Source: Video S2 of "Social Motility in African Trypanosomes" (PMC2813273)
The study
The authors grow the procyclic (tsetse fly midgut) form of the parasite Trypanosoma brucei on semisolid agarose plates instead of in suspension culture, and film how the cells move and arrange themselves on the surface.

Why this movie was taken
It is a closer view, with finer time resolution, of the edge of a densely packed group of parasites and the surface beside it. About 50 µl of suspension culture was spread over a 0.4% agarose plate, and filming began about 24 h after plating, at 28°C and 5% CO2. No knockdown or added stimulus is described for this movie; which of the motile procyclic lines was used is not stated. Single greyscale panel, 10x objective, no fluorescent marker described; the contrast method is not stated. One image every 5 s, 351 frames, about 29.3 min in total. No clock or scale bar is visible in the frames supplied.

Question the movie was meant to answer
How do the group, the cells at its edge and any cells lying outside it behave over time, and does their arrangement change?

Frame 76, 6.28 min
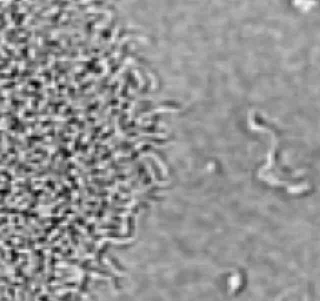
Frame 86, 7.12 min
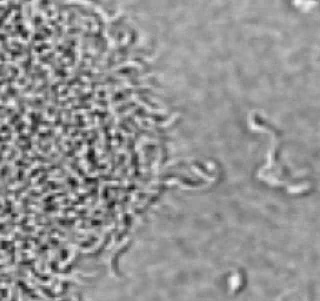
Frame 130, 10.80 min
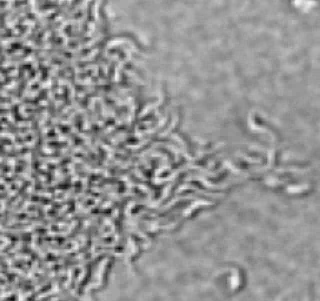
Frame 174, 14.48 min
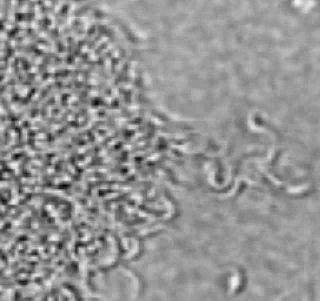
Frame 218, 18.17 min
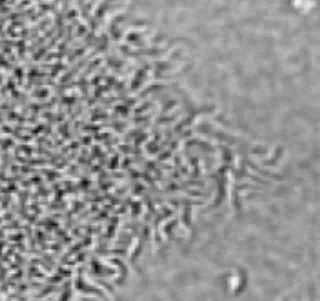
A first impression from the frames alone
Parasites outside the group stay still until group cells reach them, then leave piece by piece. Seen: the chain holds one pose for about 8 min. Its lower bend changes within one 5 s step after a slender group cell almost touches it (8.12 min). The body at the bend loses its outline as a bridge forms (10.30 to 10.80 min), the outer end goes at about 16.3 min with cells lying against it, and the hook turns, straightens and goes by 18.00 min. Each loss follows the local arrival of active cells, and bodies not reached by the group stay fixed. Inference: the chain contained live, stranded parasites that were mobilised and taken into the group. Arriving liquid, mechanical loosening and a contact cue remain possible, and no cell is followed into the interior.

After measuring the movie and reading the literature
Stranded parasites stay still until the group arrives
In one movie, one chain of parasites lying on bare gel kept a fixed pose for about 8 minutes, and its four parts changed or vanished one after another only after cells from a nearby group had come close, which is the recruitment the source paper set out to show, with some detail of order and timing added.

What could not be tested comes first: no movie here has killed cells, beads, labelled outside cells or a drop of plain medium, and loss after arrival could be measured in no second movie. Cause therefore stays open.

Procyclic trypanosomes on agarose gather into groups whose edge cells dart out and back. One winding chain lies on gel outside the group in this movie. The first reader says it is still until group cells arrive and then goes piece by piece.

The pixels agree for this one chain. In 4 of 4 segments the starting pose holds for 90 frames (correlation at least 0.96). They are then lost in turn: bend at 8.2 min, stem 12.1, outer end 16.3, hook 17.7. Drift, duplicate frames and debris movement do not explain this. For the last three segments arrival of group cells is judged by eye. At the bend, a slender cell touches in frame 98 and is back by 99, yet the bend changes at about five times baseline over the next steps, in 3 of 4 frames with a clear gap to the group. Dragging fits that badly, but a group cell left in the chain would fit, and contrast in the chain box does rise by 9-24%.

Several results cut the other way. Only 1 of 2 close approaches to the bend changed it; after frame 61 it held for 3.1 min. A round dot was touched repeatedly and was still in place 92 frames later. A faint pair left by the retreating group lay fixed for 4.5 min and then went; activity beside it was low until then, so it shows that left-behind material also freezes, not that contact fails.

In Video S1 spots far from groups are still in place in 2574 of 2779 observations after 2 h and 1563 of 1749 after 6 h. Spots scored as overrun were still present in 52-70%, but that score rests on a faulty mask and settles nothing.

The source paper filmed this to show exactly this recruitment; Fig. 2 circles the same chain and the emptied site. It leaves out, in what I read, the fixed pose, the order of loss, the approach without effect and the left-behind pair. Later work treats colonies as thin fluid layers without testing outside cells in the passages read.

Verdict: real observation, core already in the source. Reversible stranding relieved by the group's fluid is a modest, untested lead.

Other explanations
1. Contact cue wakes the cells: about 15%. For: bend changes within one 5 s step of the frame 98 contact (1 of 2 approaches). Against: the other approach had no effect; hook and outer end stay put for minutes beside altered neighbours. Not separable from fluid here. 2. Passive removal of dead or stuck cells: about 20%. For: no beat is resolved at 5 s; 3 of 4 segments go with group cells lying close. Against: bend change in 3 frames with a clear gap; the dot stayed through repeated touches over 92 frames, though it may simply be stuck harder. 3. A group cell left among the chain accounts for the bend event: about 10% as the whole explanation of that event. For: contrast rise, extra outlines. Against: the old bend outline itself is displaced; does not explain later losses. 4. Loss of contrast or covering only: below 5%. Debris and background are steady and the site is empty when uncovered.

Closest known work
Nearest: PMC2813273 (opened, the source): same chain, same recruitment after contact; what is left as new is only description (fixed pose, order of loss in 4 segments, one approach without effect, one left-behind pair). PMC7987620 (opened at keyword passages): labelled cells in thin-layer colonies on 0.4% agarose, trapped between air and gel, constantly moving inside and pausing at the border; raises fluid forces as an open question; nothing on outside cells in the passages read. PMC13489481 (opened at keyword passages): colony model with a confining liquid boundary; nothing on outside cells being mobilised in the passages read. PMC4683075 and PMC10482365 (opened at keyword passages): reviews; no such mobilisation found. PMC8807625 (abstract only): pH taxis of colonies, different.

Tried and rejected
Front distance after frame 98: mask merges with the chain. Overrun-versus-untouched survival in Video S1, two mask versions, 47% and 52-70% of 'overrun' spots still present: segmentation unsound, not used. Contrast energy as a cell count: drifts before contact, so undecided. Dot as an inert control to the end: identity uncertain after frame 120. My earlier statement that neighbouring cells failed to mobilise the left-behind pair: withdrawn, because activity at its inner end was mostly low until it went. S3 contact with still spots: 72 px and compression blocks.

